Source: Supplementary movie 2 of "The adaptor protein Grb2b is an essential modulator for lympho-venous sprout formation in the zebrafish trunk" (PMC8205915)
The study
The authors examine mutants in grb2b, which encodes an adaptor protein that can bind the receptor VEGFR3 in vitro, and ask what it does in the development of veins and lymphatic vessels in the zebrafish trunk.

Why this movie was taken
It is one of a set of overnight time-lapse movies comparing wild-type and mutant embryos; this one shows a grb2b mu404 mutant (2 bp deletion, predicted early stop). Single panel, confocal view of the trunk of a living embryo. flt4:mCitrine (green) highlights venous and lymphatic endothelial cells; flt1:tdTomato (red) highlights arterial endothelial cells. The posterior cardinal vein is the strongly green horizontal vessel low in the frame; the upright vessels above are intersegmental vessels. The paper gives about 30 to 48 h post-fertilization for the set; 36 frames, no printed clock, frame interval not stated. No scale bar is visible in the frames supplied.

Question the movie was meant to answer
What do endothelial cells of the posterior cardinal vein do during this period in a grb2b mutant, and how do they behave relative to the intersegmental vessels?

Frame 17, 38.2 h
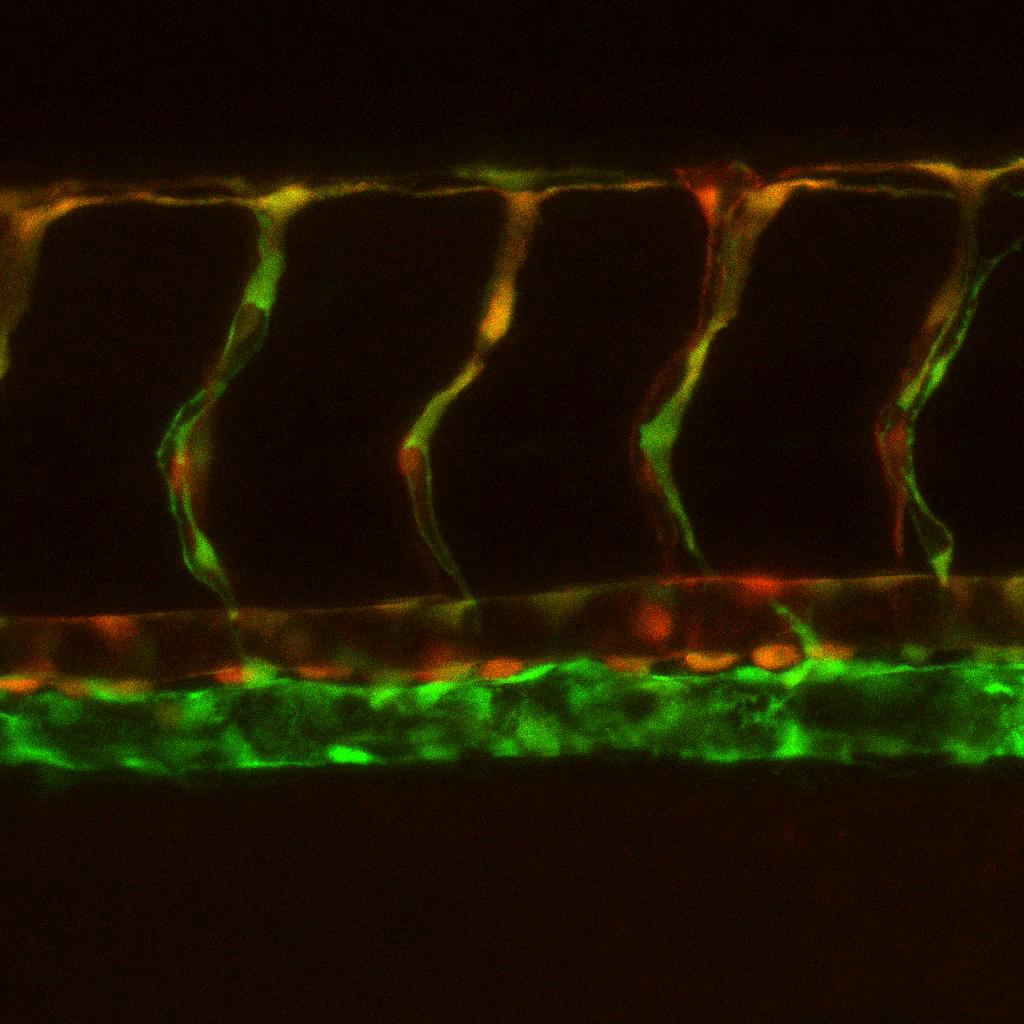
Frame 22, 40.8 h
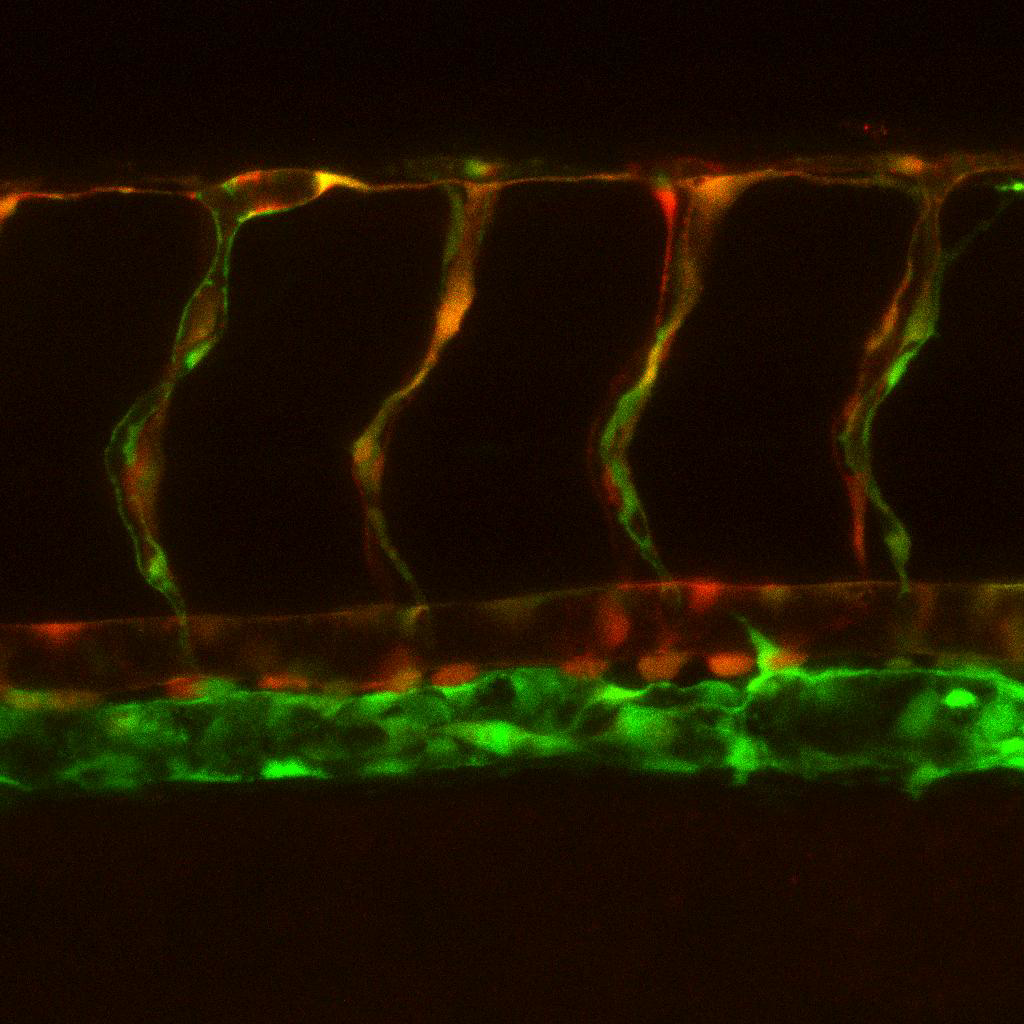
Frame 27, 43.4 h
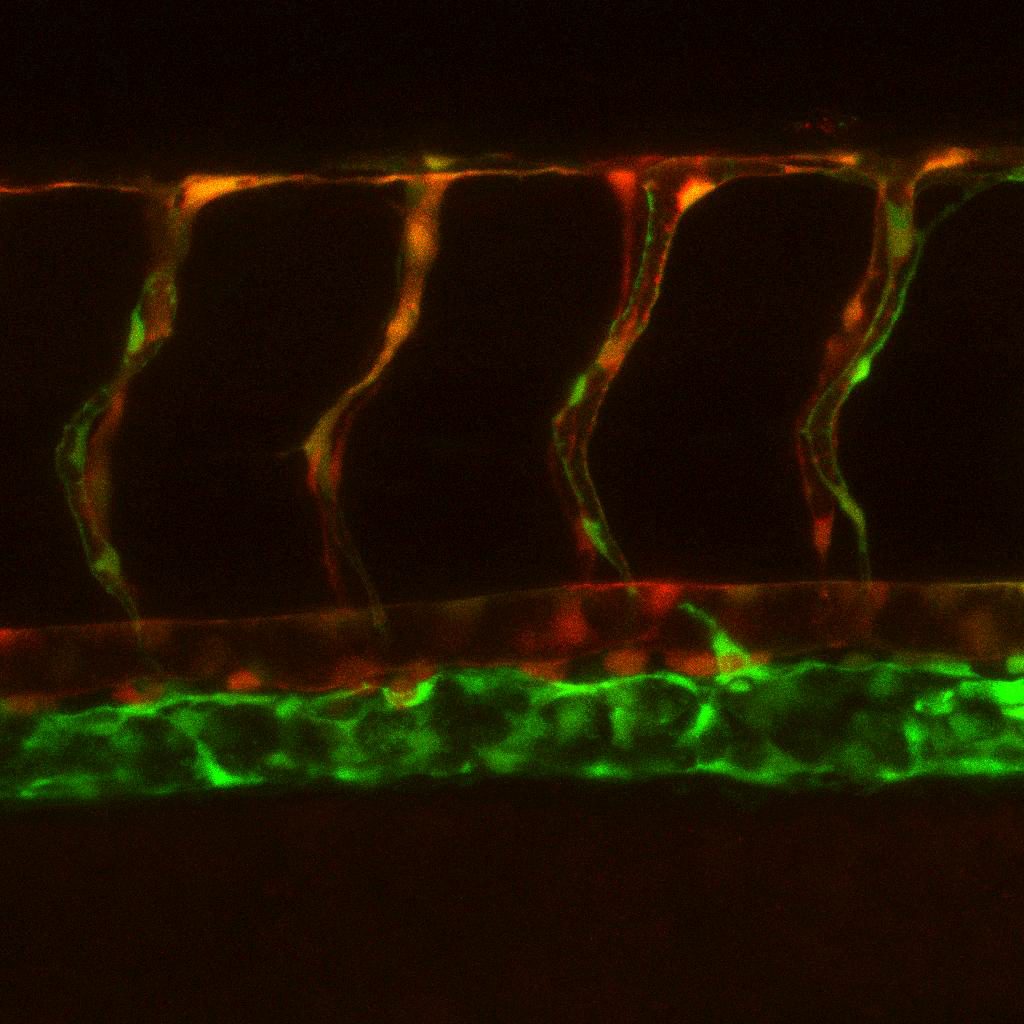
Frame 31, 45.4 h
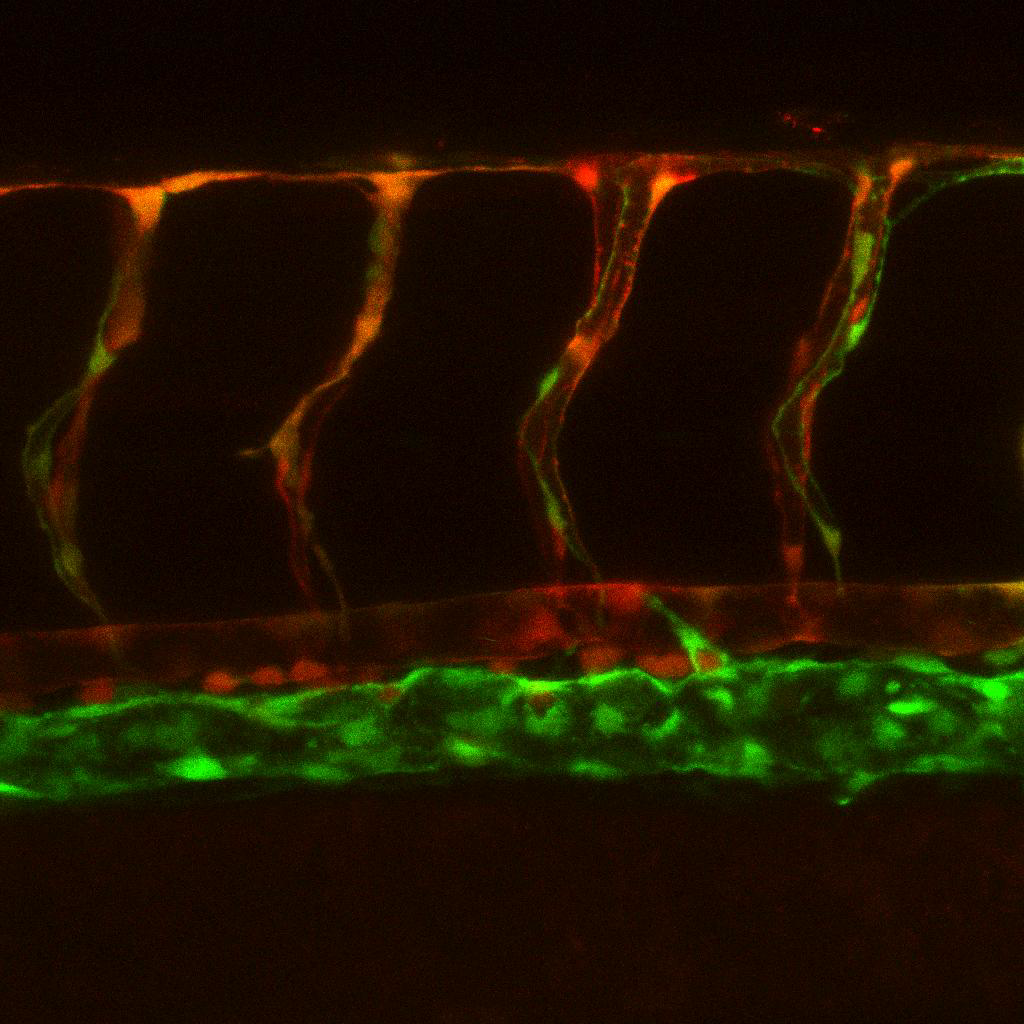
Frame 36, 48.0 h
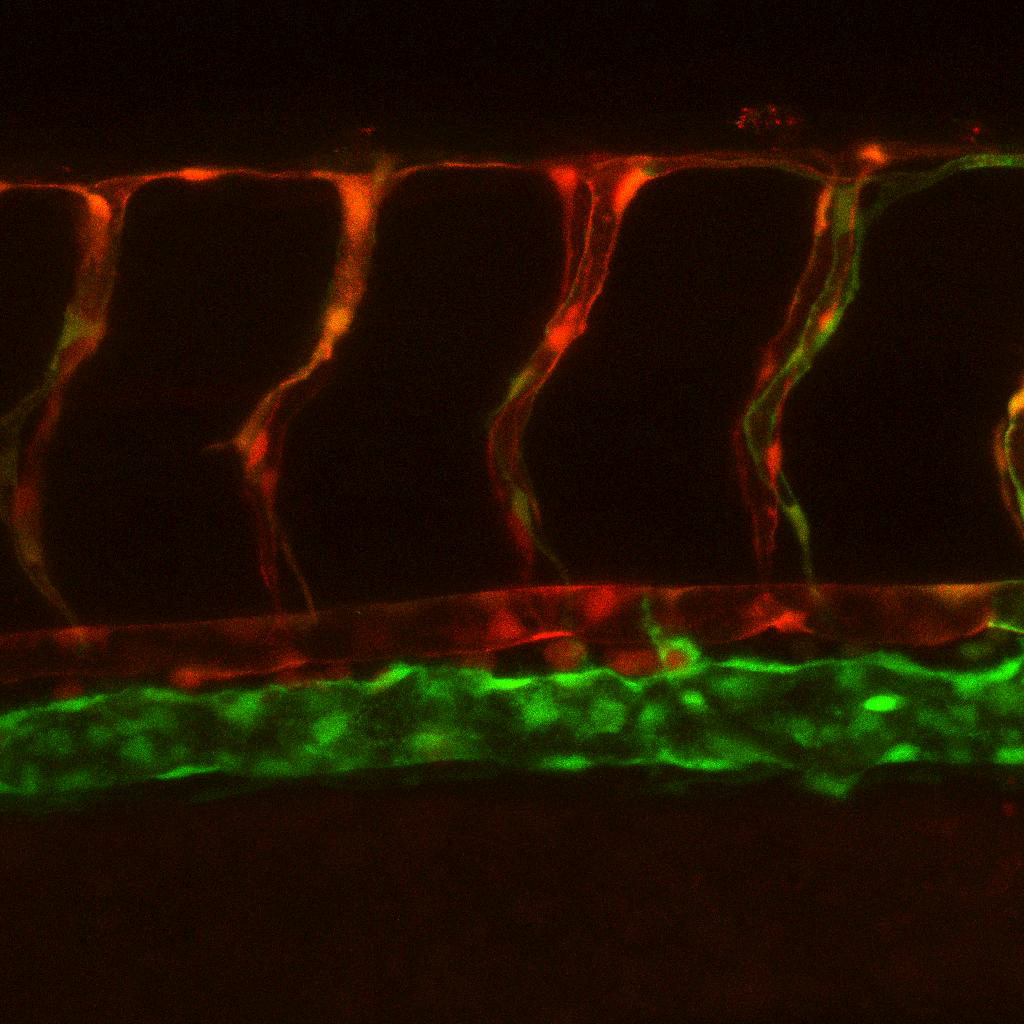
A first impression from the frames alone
The sprout base wraps around a round flt1-positive cell. Seen: from 42.9 h the triangular base outlines a round flt1:tdTomato-positive cell, and at 47.5-48.0 h it forms a nearly complete mCitrine ring around it. Known: haematopoietic stem cells emerge from the aortic floor at this age, and venous endothelium in the caudal niche can cuff them. Inference: the sprout may be held by adhesion to an emerging cell, or may be embracing it, which could help explain why it fails to move off. Projection could mimic a ring.

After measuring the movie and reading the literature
Stalled vein sprout outlines an aortic floor cell
In one zebrafish grb2b mutant, the base of a vein sprout that had already stopped lengthening came to outline, in a nearly closed ring, one rounded cell from the floor of the main artery, the only such ring seen in three movies and too late to explain why the sprout first stalled.

Two tests this claim needs cannot be run: depth sections, because these are projections, and a blood-cell marker. What follows concerns one cell in one embryo.

In this grb2b mutant a sprout rises from the roof of the cardinal vein beside a row of tdTomato-positive cells on the aortic floor. A flat red cell lies at its foot, at first overlapped by bright green. At frame 26 (42.9 h) the red cell is shorter and a hole opens in the green exactly over it; by frames 34-36 the sprout's triangular foot is a thin arch that closes a ring with the vein roof.

The ring is in the pixels. Green surrounds the cell in 92-100% of directions in frames 26 and 28-36, against 42-81% before, while two neighbouring floor cells reach at most 67%, with little or none above them. Among tracked red objects, 1 of 30 here, 0 of 31 in the second mutant and 0 of 24 in wild type carry a ring.

Several results weaken it. Floor cells lose their own green during the movie, so part of the contrast is unmasking. The measure cannot see a ring around a cell that is itself bright green, as at the sprout base in the second mutant. Wild type has partial enclosure up to 75%. A sprout bending past the cell in another plane remains possible; that the hole keeps station on the cell favours close contact (inference).

The first reader's embrace is therefore plausible. That the cell is a blood precursor rests on place, age and shape: published imaging shows such cells rounding on the aortic floor, lodging beneath it and expected to cross the vein wall. That the cell holds the sprout is not supported for the initial stall. Reach is 81 px at frame 19 and 83 px at frame 31 by one threshold, 68 and 60 px by another, so growth had ended about 3.6 h before the ring, though the trace is noisy. The one sprout that became a vein in the other mutant also had a round yellow cell at its base. Early adhesion without a visible ring, and a role in later persistence, are untested.

The source paper prints this sprout and ring in Fig. 6c''' but its legend and cartoon mention neither ring nor red cell; its own account is failed connection to an artery with high Notch signalling. My searches found no report of a trunk venous sprout encircling an aortic-floor cell. What is left is a single undescribed contact, worth checking in depth-resolved stacks with a runx1 or cd41 reporter across several mutants.

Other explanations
1. Projection: the sprout bends past the cell in another plane. For: no depth, n=1. Against: hole stays on the cell for about 10 frames. About 25%. 
2. Unmasking: a wrap or overlap existed earlier and shows only as the cell loses its own mCitrine. For: neighbour green 120 to 33, equal rise of rim/centre ratio. Against: coverage and cell length change together at frame 26, and the triangle thins to an arch at 34-36. About 25% as the main reason for the timing; compatible with wrapping. 
3. The cell holds the sprout. Against: timing and the successful sprout in the other mutant. About 7% for the initial stall; a role in the later failure to retract is untested. 
4. Macrophage or engulfment of a dying cell. For: published engulfment of blood stem cells. Against: green is continuous with the vein roof and sprout, red cell does not fragment. About 5%. 
5. Channel bleed or compression. Against: equally or more strongly red neighbours have no ring. About 2%.

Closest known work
Nearest opened: PMC11136496 (passages). Same: cells on the zebrafish aortic floor shorten and round, lodge in the sub-aortic space and are expected to pass through the wall of the underlying vein. Differs: no venous sprout around such a cell in the passages read, and mostly later (about 48-55 hpf). 
PMC8205915 (source, opened): the same sprout and ring are printed but not described. 
PMC9524573 (opened, passages): macrophages contact or engulf blood stem cells in the caudal niche; similar geometry, different embracing cell and place. 
PMC10495111 (abstract only): somite-derived endothelial cells support stem-cell emergence. 
Venous cuffing in the caudal niche is recalled knowledge; the searches returned no primary paper on it. 
Left as new: one trunk venous sprout outlining one aortic-floor cell.

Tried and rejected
Rim/centre ratio: dropped, neighbours rise equally as their own green fades. Coverage against a vein-based threshold: 1.0 in every frame, uninformative. Cuff as cause of the initial stall: not supported by timing or by the successful sprout. First automatic tip trace too noisy; repeated with three thresholds and read against gridded crops. Same rule on the yellow cell in the other mutant: blind, because its own green is near saturation. Frequency among stalled sprouts: not testable, only one large stalled sprout is available.

